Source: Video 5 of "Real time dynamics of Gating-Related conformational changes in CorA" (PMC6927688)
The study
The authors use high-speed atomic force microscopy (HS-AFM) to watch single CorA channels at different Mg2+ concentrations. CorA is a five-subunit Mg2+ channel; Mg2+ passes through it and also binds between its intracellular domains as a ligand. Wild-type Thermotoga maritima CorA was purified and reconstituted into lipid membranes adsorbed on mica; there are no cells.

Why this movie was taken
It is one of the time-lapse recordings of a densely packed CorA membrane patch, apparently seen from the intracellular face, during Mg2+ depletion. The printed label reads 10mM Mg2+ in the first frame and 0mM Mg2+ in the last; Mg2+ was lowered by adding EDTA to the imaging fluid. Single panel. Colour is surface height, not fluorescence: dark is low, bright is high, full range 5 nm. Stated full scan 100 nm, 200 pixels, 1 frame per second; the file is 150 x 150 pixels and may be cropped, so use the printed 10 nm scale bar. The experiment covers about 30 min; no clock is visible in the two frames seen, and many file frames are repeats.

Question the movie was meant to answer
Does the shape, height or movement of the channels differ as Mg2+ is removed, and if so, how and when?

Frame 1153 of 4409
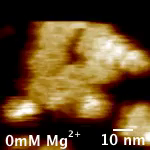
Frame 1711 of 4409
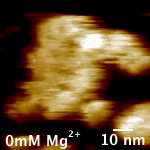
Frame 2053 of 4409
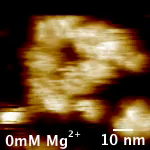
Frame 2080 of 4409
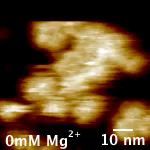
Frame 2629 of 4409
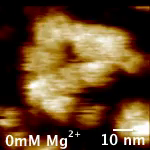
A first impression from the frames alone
One trackable channel goes from ring to disc to tall peak under matched packing. The upper-left site stays occupied by an apparently single channel-sized object, so it gives the nearest thing to a single-molecule trace. With the bay open, it is ring-like with a central dip in the sampled scans at 1006 (2 mM), 1509 and 2080 (0 mM). It is a flat, rim-less disc at 2390, 2767 and 3521, and very tall and mostly dip-less at 4024, 4150 and 4402. With the left edge filled, rings or dips appear at 3018 to 3270 and off-centre peaks at 3647 to 3853. Structural work expects the intracellular domains to become asymmetric and flexible when the intersubunit Mg2+ is lost. The inference is that one channel visits at least three shapes (ring, disc, single peak) and that its preferred shape drifts long after the 0 mM label. Matching for neighbour geometry removes much of the packing confound. The order is not strict: the channel is already saturated at 2893 and a disc again at 3521, which favours exchange between states over a one-way change. Tip change remains an alternative.

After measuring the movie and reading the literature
One channel flips from ring to tall peak
As magnesium is stripped away, one channel in one movie first looks like a ring with a central hole and later flips repeatedly between a low shape and a tall peak, spending more time tall, which is the behaviour the source paper already plots for this same membrane patch.

Two tests that the causal claim needs cannot be run here: a constant-Mg2+ recording as long as this one, and Mg2+ add-back on this channel. The cause is therefore inferred, and everything counted below concerns one site in one movie.

CorA's intracellular end is a five-petalled ring when Mg2+ sits between subunits; without it, domains can move inward and stand taller. The first reader proposed that the upper-left channel visits ring, flat disc and tall peak, with preference drifting under matched packing.

The ring loss is real. With the left bay open, 42 of 70 scans up to frame 2505 are rings and 4 tall; from 2713, 0 of 70 are rings and 53 tall. Grouped into 11 episodes, the dip declines with time (rho -0.88). Within 0 mM the dip trend holds (10 episodes, p 0.008) but the height trend does not reach significance (p 0.08), and no trend is significant over the 6 latest episodes. Across all scans, hysteresis finds no tall episode before frame 1900, then 29 up-steps and 28 down-steps, with tall occupancy 0.38, 0.56, 0.80. Exchange is thus supported over a one-way change.

The three-shape claim fails its test: two clusters fit better than three. The quoted disc at 2390 is a ring, and two quoted rings are cut by the scan edge. Packing is only partly matched, since tall is commoner in late bay-open than bay-closed scans (53 of 70 versus 67 of 143), and scan-wide height offsets contribute (rho 0.70). Tip change is unlikely but not excluded: edges stay sharp, yet ring counts elsewhere also fall, with a nonspecific counter.

Depleted Videos 4, 6 and 8 contain similar shapes by eye; ring density falls in Video 4 and not in 10 mM Video 7, whose clock covers only about half a minute.

The source paper reports this already. Figure 3b shows this patch with rising elevated fraction; Figure 3a shows one channel flipping for 27 min; Figure 2b shows the height gain; Figures 4 and 5 classify shapes, including low asymmetric ones; Figure 2 supplement 2 repeats the loss of rings under controlled exchange. Figure 3a may be this very molecule (about 60%): its trace fits here best (0.53 versus 0.50), but idealised steps and scan-corrected versions fit other places equally well or better. A scattering study supports exchange yet finds no Mg2+-dependent average change.

What is left is a left-neighbour-matched count. Verdict: partly confirmed, already published, low interest.

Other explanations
Scan-wide flattening or feedback offset (~15% as main cause; certainly contributes): for, rho 0.70 with the rest of the patch and the bright ring at 889; against, the dip itself reverses sign.
Tip change (~8%): against, edge slope did not fall (0.29 to 0.35 nm/px) and late site-tall scans have no fewer rings elsewhere (7.3 versus 7.0 overall). For or unresolved: rings elsewhere decline 11.0 to 7.0 from 2 mM to the end, expected from either Mg2+ loss or tip change; the ring counter is nonspecific, and the lower-right mass the first reader proposed as reference moves at the frame edge.
Packing: only the left neighbour is matched. Late bay-open scans are tall in 53 of 70 versus 67 of 143 bay-closed, so neighbour state may still matter or accompany height; this counts against packing having been removed.
Molecule exchange at the site (~10%): ring centre shifts a few pixels around 1700-1900, partly scan-edge cropped.

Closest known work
PMC6927688 (source, opened): same patch, same ring-to-tall exchange and rising tall occupancy; possibly the same molecule. Left as new: only the left-neighbour-matched count (42 of 70 to 0 of 70 rings).
PMC8865849 (opened in passages): SANS/MD/NMR support symmetric-asymmetric equilibrium but find no Mg2+-dependent change in average conformation, which speaks against a large Mg2+-driven shift.
PMC4579555 (opened in passages): asymmetric cryo-EM of M. jannaschii CorA at low Mg2+; static.
PMC4504495 (not opened; abstract opening only): MD of pore wetting without regulatory ions.

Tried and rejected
Three discrete shapes: two clusters preferred. 'Disc' at 2390: ring. Lower-right mass as tip reference: unsuitable; no scan-to-scan relation with the site (0.02). Bay opening as overall driver of site height: rho 0.06, but tall is more frequent in late open scans. Firm identification with Fig. 3a: not specific under two of the stricter tests. Literature search for other CorA HS-AFM: only the source found.

